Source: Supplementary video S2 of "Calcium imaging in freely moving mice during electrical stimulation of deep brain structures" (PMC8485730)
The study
The authors combine a head-mounted single-photon microscope with an electrode in the subthalamic nucleus (STN) in C57BL/6J mice, most of them given a one-sided 6-OHDA lesion to model Parkinson's disease. They image the dorsal striatum under isoflurane and during open-field behaviour.

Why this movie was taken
It shows example striatal recordings. Cells express the calcium sensor GCaMP6m (AAV9, CAG promoter; brighter when calcium rises) and are viewed through a 1 mm GRIN lens. Left panel: raw fluorescence. Right panel: ΔF/F, the change relative to baseline. Playback is 8x; there is no clock or scale bar. The white circle at lower left is not explained; it may be a stimulation indicator. The text cites S2 for an awake mouse in the open field, but the frames show no animal or state label, so an anaesthetised recording with STN stimulation (30, 80 or 130 Hz trains of 10 s) cannot be excluded.

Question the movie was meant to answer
Does striatal calcium fluorescence change during the recording, when, and is any change confined to individual cells or spread across the field?

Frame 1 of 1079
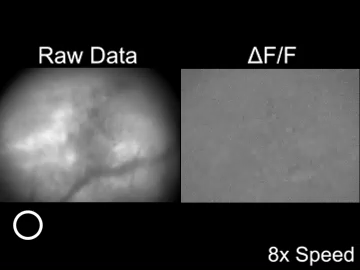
The tissue is dorsal striatum, the input station of the basal ganglia. In rodents about 95% of its neurons are spiny projection neurons, which sit hyperpolarised and mostly silent until convergent cortical and thalamic glutamate drives them to fire, with dopamine tuning their responsiveness. Firing admits calcium through voltage-gated channels, and GCaMP6m brightens, then fades over roughly a second. Because CAG is not neuron-specific, astrocytes may also contribute, as may dendrites and axons in the neuropil. The STN lies downstream of the striatum, so stimulating it would probably act back through cortical axons, dopamine neurons or passing fibres. The test is whether calcium changes, and whether it does so in single cells or across the tissue.

At this moment the striatum sits close to its calcium baseline: ΔF/F is almost uniform, with only faint mottling and no convincing active cell. The patchy raw brightness therefore mostly reflects resting sensor level, expression density and depth, blurred by out-of-focus light, rather than ongoing firing. A branching blood vessel crosses the tissue as a dark band because haemoglobin absorbs the light; its faint trace in ΔF/F probably reflects slight motion or blood flow. The circle is unfilled; if it marks stimulation, this is probably a pre-stimulus state.

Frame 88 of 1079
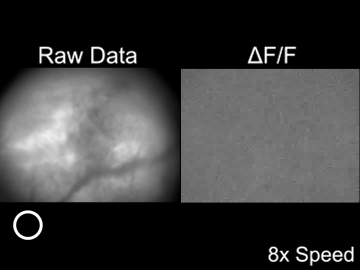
The striatal tissue stays near its calcium baseline: no cell-sized spot brightens and persists in ΔF/F, and no coordinated rise crosses the field. The whole ΔF/F field is slightly dimmer than at the start, but it fell early and then levelled off. That is too small and uniform to suggest neurons being silenced, and settling of the baseline or the illumination could explain it equally well.

The quiet fits spiny projection neurons, which from other work rest well below threshold and fire only when many excitatory inputs coincide. It does not prove silence, because single spikes or brief, sparse transients could be lost in the noise and out-of-focus haze, and it cannot separate anaesthesia from quiet wakefulness. The vessel holds its position and its faint ΔF/F trace has largely faded, so the tissue is mechanically stable, which supports the earlier view that the trace was not calcium. The circle remains unfilled, so this interval still serves as a probable pre-stimulus reference.

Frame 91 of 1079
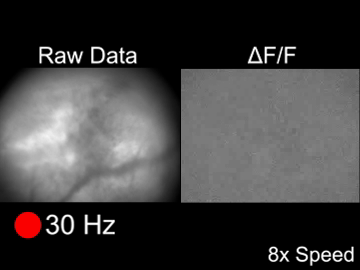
The 30 Hz stimulation has just begun, presumably in the STN, but the striatum has not yet clearly answered. ΔF/F remains featureless, with no bright cell body and at most a slight, even lift over the field that is too small to separate from baseline flicker. The indicator filling and the frequency label appearing settle the earlier doubt: the preceding quiet stretch was a pre-stimulus baseline.

The pulses probably excite axons near the electrode first, including cortical fibres and passing dopamine axons. Any striatal response would then need transmitter release, enough summed input to bring spiny projection neurons to threshold, and calcium entry that GCaMP6m reports with a lag of up to a few hundred milliseconds. A missing response this early therefore does not show that the striatum is unresponsive. The vessel and resting fluorescence pattern hold their place, so the onset brings no obvious tissue movement that could mimic calcium.

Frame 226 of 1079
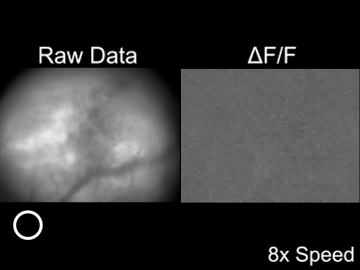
The striatum answers the 30 Hz train with a slow, tissue-wide rise in GCaMP6m fluorescence, which then reverses and overshoots downward. Taking the train as 10 s, ΔF/F climbs for about 8 s while the raw signal gains only about 2%, and roughly 80% of the rise remains when the pulses stop. The signal crosses its pre-stimulus level some 10 s later and keeps sinking until about 25 s after the train. The dip is about three-quarters as deep as the rise was high. The faint lift at onset was therefore probably the start of this response.

No cell body stands out in single frames. Averaged over the train, a few faint points appear beside the dim central tissue, so some cells probably respond weakly within a mostly shared signal from neuropil and out-of-focus cells. A fall this slow outlasts a single GCaMP6m transient, suggesting lingering network activity or an astrocyte contribution.

One vessel border brightens slightly during and after the train, which suggests a minute displacement or narrowing. The dip could reflect reduced activity or baseline drift. More absorbing blood would look the same, but in rat striatum driving neurons or their inputs constricted vessels instead [PMC10907631]. One train cannot rule out a coincidental fluctuation.

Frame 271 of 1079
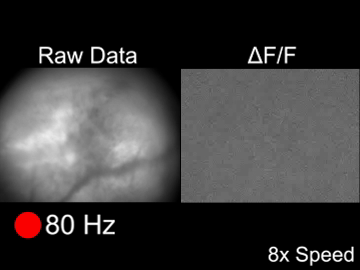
The striatum stayed quiet through the rest period and now meets the 80 Hz train from a settled state, with no clear response yet. Between trains, ΔF/F holds near its post-train level apart from small whole-field flicker. No cell body brightens, and no slow swell like the one during 30 Hz appears. That absence modestly strengthens the link between the earlier rise and stimulation, although one train still cannot prove it.

At 80 Hz the pulses arrive 12.5 ms apart, far too fast for GCaMP6m to resolve, so the sensor can report only summed calcium. Stimulated axons may deliver more transmitter per second than at 30 Hz, but synaptic depression, conduction failure or recruited inhibition could limit the gain. Any slight lift at this onset is within the flicker, and calcium has probably had little time to build. The vessel remains fixed, so movement does not confound this new baseline.

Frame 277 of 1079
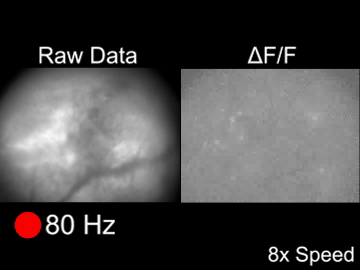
The striatum now answers the 80 Hz train at two scales. Calcium rises across the tissue early in the train, and a few discrete spots then emerge above that rise. ΔF/F lifts almost everywhere first, and small bright points follow: a loose cluster on one side of the dim central tissue and isolated points on the other. They hold their places over successive frames, unlike noise.

The shared rise probably pools calcium in neuropil and out-of-focus cells. The spots are probably somata of spiny projection neurons or interneurons driven past threshold by summed input, though astrocytes cannot be excluded. The diffuse lead fits axonal and dendritic calcium preceding spiking, but weak spots may simply have been hidden earlier.

A second rise tied to a train makes coincidence less likely. Cells stand out here as they did not at 30 Hz, but train order could matter as much as frequency. The vessel stays put, and increased blood volume would dim the signal, so neither easily explains the spots.

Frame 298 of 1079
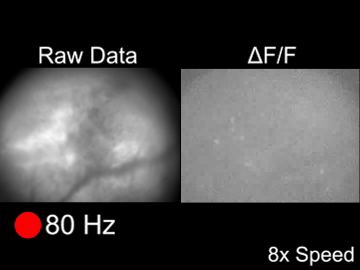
The striatal response to 80 Hz peaks about 4 to 5 s into the train, if it lasts 10 s, and then fades at two different rates while the pulses continue. The active spots sharpen and brighten together, including the loose cluster, a few cells nearer the vessel and a focus across the dim central tissue. The cluster cells then lose more than half of their contrast before the train ends. The shared ΔF/F rise declines far less and still holds about three-quarters of its peak. Because the same compact sites brighten and dim in place, they are very probably cell bodies. The far focus instead spreads into a soft patch, probably out-of-focus cells or neuropil.

GCaMP6m decay alone would not end the somatic signal if firing continued, so net drive to these cells has probably dropped. Depleted transmitter release, axons failing to follow 80 Hz, recruited interneuron inhibition or the cells' own adaptation could each do this. The persistence of the shared signal suggests that axons, dendrites or glia keep raised calcium after the somata have faded, although slow clearance would look similar. A change in absorption or illumination would scale cells and background together, so it does not explain their separation.

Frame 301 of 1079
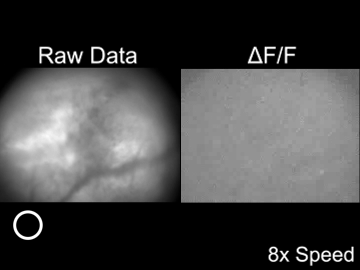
The striatum ends the 80 Hz train with its cells nearly quiet but much of its shared calcium signal still up, and switching off the pulses triggers no visible rebound. The remaining cluster cells were already fading in the last moments of stimulation and merge into the background around its end, while the shared ΔF/F signal stays at roughly 70% of its peak rise. The cells' decline straddles the offset, so it fits an earlier drop in drive better than a sudden loss of input. Their GCaMP6m is probably just reporting the clearance of leftover calcium by pumps and buffers, although video compression could hide the faintest traces. The raised background shows that neuropil, out-of-focus cells or glia have not yet returned to rest.

One compact spot just beyond the vessel outlasts the others and is still visible after the train. That cell probably accumulated more calcium, fired later, or clears calcium more slowly; continued firing is also possible, and this short stretch cannot tell these apart. Its persistence shows that recovery is not uniform across cells, which a field-wide absorption change alone would not explain.

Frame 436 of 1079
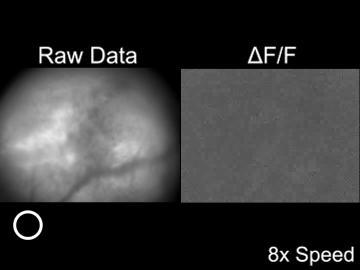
The striatum undergoes a long, tissue-wide fluorescence decline after the 80 Hz train, ending well below its pre-train level, with no new cell-sized activity. Taking the train as 10 s, ΔF/F crosses the pre-train level only about 27 s after the pulses stop and keeps sinking until about 44 s, when it nearly levels off. That is far slower than GCaMP6m decay. The final deficit is a little over a quarter of the height of the preceding peak.

The lasting spot near the vessel loses its compact shape. One border of the vessel then stays brighter than the tissue around it for roughly half a minute before fading. It lies along the vessel rather than on a cell, so a small displacement or narrowing of the vessel is more likely than firing, although calcium in nearby processes remains possible.

The early part of the fall could reflect waning neuropil or astrocyte calcium. The undershoot needs something more, such as prolonged network suppression, added blood absorbing light, or bleaching and baseline drift. A narrowed vessel would argue against added blood, and in rat striatum driven activity reduced blood volume [PMC10907631]. ΔF/F alone cannot distinguish these.

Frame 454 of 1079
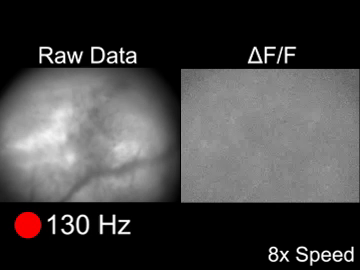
The striatum answers 130 Hz with an abrupt, tissue-wide fluorescence rise, faster and larger than its responses early in the earlier trains. ΔF/F stays low and featureless through the last of the rest period and at onset, then brightens across nearly the whole field within about a second, judging by the 10 s train. No cell bodies stand out, and the raw tissue brightens slightly.

The stimulated axons have probably delivered dense, near-synchronous input, raising calcium in terminals, dendrites and out-of-focus cells together. Such a haze could hide individual somata, so their absence does not mean that cells are not firing. Prior trains may also have primed the circuit, leaving frequency and order entangled.

Increased blood volume would dim the tissue. A constant electrical offset should inflate ΔF/F most at the dim margins, yet the corners look weaker, which argues against it. A brief illumination change remains possible until the signal's later course is seen.

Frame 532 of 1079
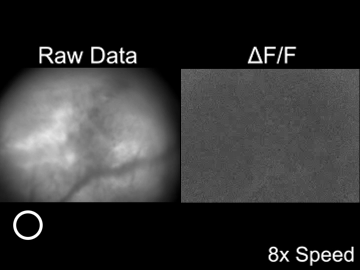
The 130 Hz train recruits individual striatal cells as well as the whole tissue, and the response collapses early. If the train lasts 10 s, shared ΔF/F peaks about 3 s in and by about 6 to 7 s has lost well over half of its rise, then lifts slightly, mainly on the far side, before offset. After the diffuse surge, compact spots appear on both sides of the dim central tissue and near the vessel, with a soft glow on the far side. The cluster from 80 Hz returns, so many of the same excitable cells were probably driven again. A spot beyond the vessel that was silent at 80 Hz joins them and is the one still visible at offset. Discrete cells make an illumination change a poor explanation for the whole response. Its early loss again suggests synaptic depression, axonal failure or recruited inhibition.

During the train a paired dark and bright streak briefly marks the vessel's edge as the tissue shifts slightly, so this is movement, not firing.

Afterwards ΔF/F holds partly raised for about 8 s, then sinks across the field to about its pre-train level by the current frame. Calcium clearance, suppressed neuropil activity, blood absorption or baseline drift could each contribute.

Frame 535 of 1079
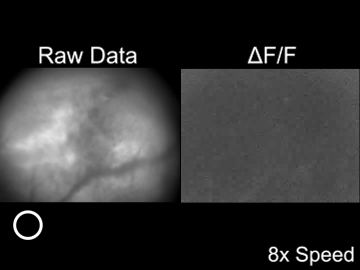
The striatum did not visibly change over this interval, which lasts about a second judging by the 10 s train. Calcium fluorescence stays at the low level reached after the 130 Hz train: ΔF/F is featureless apart from fine grain, and any further dimming is within the flicker between frames. A very faint point beside the dim central tissue sits over a small bright feature in the raw view in both frames. It is too weak to call an active cell, and slight tissue movement at that bright feature would look the same.

A second is long enough for a strong GCaMP6m transient to begin, so the neurons in view are probably producing no large bursts, although sparse spikes would escape detection. This brief stretch cannot show whether the low level reflects suppressed neuropil activity, blood absorption or baseline drift; slow recovery toward the pre-train level would make drift or bleaching less likely.

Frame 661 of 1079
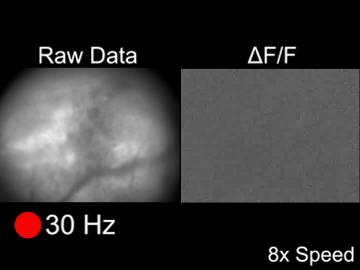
The striatum answers a second 30 Hz train with another shared, tissue-wide rise, while individual cells are barely detectable. ΔF/F sinks through the rest period to a floor well below its level before the 130 Hz train. It then climbs throughout stimulation, by more than in the first 30 Hz train, although the raw signal gains only about 4% and its pattern barely changes. The stimulated axons are probably again raising calcium in neuropil and out-of-focus cells. Because the train started in a trough, some of the gain may be recovery from what depressed the signal.

No cell body stands out in single frames. Averaged over the train, faint points appear in the cluster region, where cells responded to the faster trains, at roughly a tenth of their 80 Hz brightness. Those cells probably receive the 30 Hz input but are driven only weakly. This repeat, after the higher-frequency trains had recruited cells, makes frequency a better explanation than progressive priming, though fatigue left by those trains could also limit the cells.

The reversal of the decline shows that the tissue can still brighten, but does not exclude drift beneath the response. A brief streak along the vessel border during rest coincides with a slight sideways shift of the tissue, so it reflects movement rather than firing.

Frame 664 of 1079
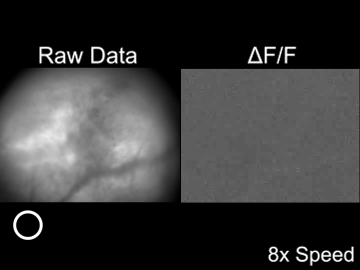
The second 30 Hz train ends with the striatum still at the modestly raised fluorescence it reached during stimulation, and the offset brings neither a sharp drop nor a lasting rebound. ΔF/F is about as bright just after the train as in its last moments, and no cell body stands out. This matches the first 30 Hz train, whose signal also outlasted the pulses. Calcium in neuropil and out-of-focus cells has probably not yet cleared, since less than a second has passed and pooled GCaMP6m signals decay slowly; continued network activity or an astrocyte contribution remains possible.

Around the offset the tissue probably shifts slightly. Faint dark and bright patches appear together beside the dim central tissue and toward the vessel, with a small overall lift, then vanish almost at once. A strong calcium transient should fade more slowly than that, so this is unlikely to be a burst of firing triggered by the end of stimulation.

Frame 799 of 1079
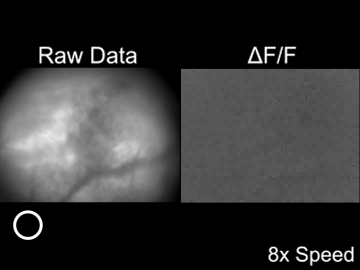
The striatum loses most of the fluorescence it gained during the second 30 Hz train, then partly recovers without any stimulation. If the train lasts 10 s, about half of the drop comes within 4 s of offset. ΔF/F goes on sinking more slowly to its lowest point about 18 s after the train, then climbs back by nearly half of what it lost over roughly the next 15 s and holds there. No cell body brightens during this recovery. The first 30 Hz train also left a rise that outlasted the pulses and then reversed, so a slow tail is a repeatable part of the response, probably pooled neuropil calcium clearing as residual network or astrocyte activity wanes.

The recovery is informative. Steady bleaching or drift can only carry the signal one way, so neither alone explains the fall, and the tissue settles above the trough from which this train began. A slow depression left by the 130 Hz train is probably lifting, whether it was suppressed activity or a vascular change. Late in rest, ΔF/F is faintly darker near the vessel and in a soft patch across the dim central tissue, which could mean local blood absorption or slight movement, but is barely above noise.

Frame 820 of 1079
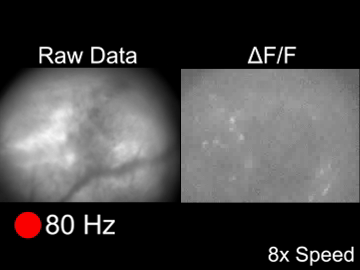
The striatum answers the second 80 Hz train as it did the first, with a tissue-wide calcium rise followed by discrete active cells. ΔF/F stays low and featureless through the last of the rest, lifts across the field soon after onset, and then the spots emerge and sharpen, all within about three seconds judging by the 10 s train. The cluster beside the dim central tissue returns in a similar layout, so much the same excitable cells are probably recruited again, by the same stimulated axons.

This strong return, soon after a 30 Hz train that barely lit these cells, weakens the idea that fatigue had silenced them. Faster pulses probably let synaptic input and calcium sum far enough to drive somata, although total pulse number also rises with frequency.

Other spots lie beyond the vessel. One of them was silent in the first 80 Hz train and first appeared at 130 Hz, so recruitment is not identical from train to train. The spots are not confined to the vessel's edge, which favours active cells or processes, though slight vessel movement could contribute. A blood-volume increase would dim the tissue, so it cannot explain the rise.

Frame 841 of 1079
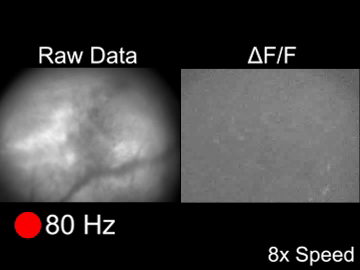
The striatum again lets its 80 Hz response fade while the pulses continue, its cells more steeply than its background. If the train lasts 10 s, the cluster cells brighten for another one to two seconds. Their number and contrast then fall over roughly the next five seconds to about a quarter to a half of their peak. The shared ΔF/F rise, which held a plateau until about 7 s into the train, drops to roughly two-thirds of its height. Early loss of somatic drive is therefore a repeatable feature of this circuit's 80 Hz response, probably through synaptic depression, axons failing to follow, recruited inhibition or the cells' own adaptation. Calcium buffering and clearance would then set how quickly GCaMP6m dims.

Cells do not fade in step: some cluster members vanish early, others linger, and spots beyond the vessel remain among the last visible. Such differences fit unequal input or calcium clearance better than field-wide absorption alone. Across the dim central tissue, a soft glow again outlasts the brightest phase of the cluster, probably from neuropil or out-of-focus cells. The elongated spots beyond the vessel could be processes or closely packed cells, with slight vessel movement still possible.

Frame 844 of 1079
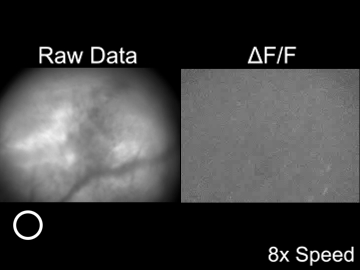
The striatum leaves the second 80 Hz train much as it left the first: stopping the pulses triggers no visible rebound, and the last active sites simply keep fading. The final traces of the cluster beside the dim central tissue sink into the background around the offset, while the shared ΔF/F signal slips only slightly, barely beyond flicker. Drive to these cells had probably already dropped, so GCaMP6m is mostly reporting leftover calcium being cleared.

Elongated spots beyond the vessel outlast the cluster, weaker but still visible after offset. A site in this region also lasted longest after the first 80 Hz train, but it was a neighbouring spot rather than these. The region may therefore share stronger input or slower calcium clearance, while which cell lasts longest varies; two trains cannot exclude chance. Less than a second has passed, so lingering GCaMP6m fluorescence alone could account for it. Their streaked shape still allows slight tissue movement to contribute, and compression changes between frames make their exact fading rate unreliable.

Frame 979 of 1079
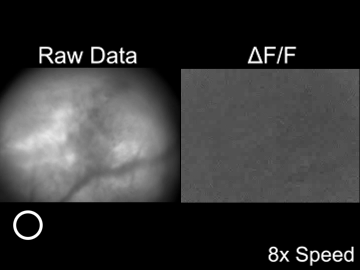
The striatum loses its remaining 80 Hz response in two phases: a fast drop, then a slow sink to a plateau just below its pre-train level. If the train lasts 10 s, about half of the shared ΔF/F fall comes within about seven seconds, and the elongated spots beyond the vessel all but vanish with it. Their loss fits clearance of leftover calcium and argues against prolonged firing there. The slower decline crosses the pre-train level about 21 s after offset and takes roughly another two train lengths to flatten, too long for GCaMP6m decay alone. Its levelling off makes steady bleaching a poor sole cause. The undershoot is far shallower than after the first 80 Hz train, so the depth of this after-dip is not fixed by frequency alone; the longer-term state of the tissue probably matters.

Late in rest, a faint darker patch forms across the dim central tissue, with weaker darkening near the vessel, then partly fades. Darkening in the same regions after the second 30 Hz train makes noise less likely. Local blood absorption is possible, but suppressed neuropil activity, where the soft glow appeared during stimulation, would look similar, and slight vessel movement could contribute. A weak, diffuse brightening beside the central tissue comes and goes without resolving into cells, so it does not show a rebound.

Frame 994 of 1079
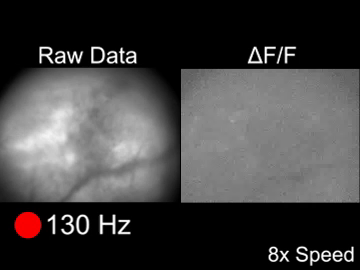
The striatum answers the second 130 Hz train as it did the first, with an abrupt calcium rise across almost the whole tissue. ΔF/F stays low through the last of the rest, then jumps within about a second of onset if the train lasts 10 s, and the raw tissue brightens slightly. Dense input from stimulated axons has probably raised calcium in terminals, dendrites and out-of-focus cells together, before any depression or axonal failure can limit it.

A few faint points already show through this haze, the clearest in the cluster region beside the dim central tissue, so somata there are probably being recruited again. Local points make a uniform illumination change a poor explanation, and the weaker rise at the dim corners argues against a constant electrical offset.

The repeat, after a modest 30 Hz response in between, favours frequency over cumulative priming, although 130 Hz has followed 80 Hz both times. A dark streak along one vessel border, already faintly present late in rest, suggests slight movement or calibre change, not firing.

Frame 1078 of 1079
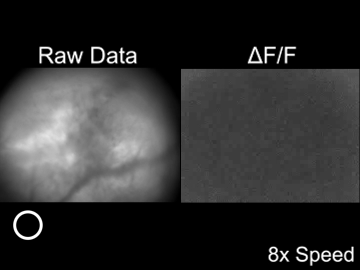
The striatum lets its second 130 Hz response run down early in the train, then sinks well below its pre-train level once the pulses stop. If the train lasts 10 s, the shared surge peaks about 2 to 3 s in and has lost about two-thirds of its rise by 6 to 7 s, then lifts slightly on the far side before offset, as in the first 130 Hz train. Compact spots appear in the cluster, at the field's near edge, across the dim central tissue and beyond the vessel. The near-edge spot was barely active in earlier trains. The spots fade during the train, some leaving faint traces and a soft far-side glow, so lost drive through synaptic depression, axonal failure or recruited inhibition remains likely.

One vessel border darkens strongly during the train while the other brightens slightly, which fits a small displacement better than dilation. Afterwards the signal holds partly raised for some 7 s. A brief tissue shift then precedes an abrupt step down, so part of this fall may be movement. ΔF/F is still sinking when the movie ends, about 19 s after offset, so its floor and recovery are unseen. Suppressed neuropil activity, blood absorption or drift could explain it.

Across both cycles, calcium rises tissue-wide at every frequency, while individual cells stand out only at 80 and 130 Hz, always within one fixed train order.

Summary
The dorsal striatum is normally quiet because spiny projection neurons need many coincident inputs to fire. Here, stimulation, presumably in the STN, probably reaches it through driven axons, and GCaMP6m reports the resulting calcium. If each train lasts 10 s, its roughly 30 frames give about 3 frames per second, so the movie spans about 6 minutes, with trains starting about a minute apart.

After a quiet baseline (frames 1–88, to 30 s), 30 Hz raised fluorescence diffusely by about 2% of the raw signal, followed by a dip nearly as large (frame 226). At 80 Hz (from about 90 s) a shared rise of about 8% was joined within about 2 s by discrete, probably somatic, spots (frame 277). The cells faded before offset while about three-quarters of the shared rise remained. At 130 Hz (from about 150 s) the surge was faster, about 9%, and collapsed to under half within 6 to 7 s. Fluorescence then sank below its pre-train level (from about frame 535). The second cycle repeated this order: 30 Hz near 210 s, with an unstimulated partial recovery afterwards (frames 721–799), 80 Hz near 270 s (frame 820) and 130 Hz near 330 s, ending in a decline still under way (frame 1078, 359 s).

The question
Striatal fluorescence does change, repeatedly and in step with stimulation; the movie answers this clearly. It is partly clear on where. The rise is tissue-wide at all three frequencies (frames 226, 277, 454, 661, 820, 994), while compact spots stand out only at 80 and 130 Hz (frames 277–298, 820–841 and during both 130 Hz trains). The change is therefore both shared and local. The split is graded, not all-or-none: averaging each 30 Hz train reveals a few faint points in or near the cluster, in the second train at about a tenth of the 80 Hz brightness. Spots cannot be assigned to a cell type. The fixed train order leaves frequency, pulse number and history entangled. The companion movie shows a freely moving mouse beside a recording that fluctuates widely on its own. The absence of an animal here, the quiet rests and the minute tissue shifts suggest anaesthesia without proving it.

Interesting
1. Responses at 80 and 130 Hz run down while the pulses continue. The shared signal falls by about a quarter to a third at 80 Hz but by more than half at 130 Hz, and cells fade more than the background. I am confident of the fading, not the cause. In the STN itself, prolonged high-frequency stimulation keeps afferent-terminal calcium raised while glutamate release falls [PMC12672378], so synaptic depression is a good candidate; axonal failure or recruited inhibition could also act. Recording cortical axon calcium and glutamate release in the striatum during the trains, then blocking GABA-A receptors locally, would separate these.

2. After most trains, fluorescence sinks for tens of seconds to below its pre-train level, and then partly recovers in the rest after the second 30 Hz train, which steady bleaching cannot do. Suppressed neuropil activity or a change in blood volume could cause the sinking. I do not favour blood: the streaks along the vessel look more like small displacement, and in rat striatum driving neurons or their inputs constricted vessels, although dopamine release was linked to dilation [PMC10907631]. Adding a calcium-insensitive fluorophore or isosbestic excitation, with electrophysiology, would test it.

3. The cluster beside the dim central tissue returned in all four fast trains, while other sites varied. A spot beyond the vessel was silent in the first 80 Hz train but strong after its debut at 130 Hz, a far-side spot was weaker in the second 80 Hz train, and a spot at the field's near edge was strong only in the last 130 Hz train. The circuit may hold a stable, strongly driven core with a variable fringe. I am fairly sure of the cluster, less of the fringe's cause, since history and slight movement could contribute. Motion-corrected cell tracking over randomised repeats, with D1, D2 or interneuron labels, would test it.

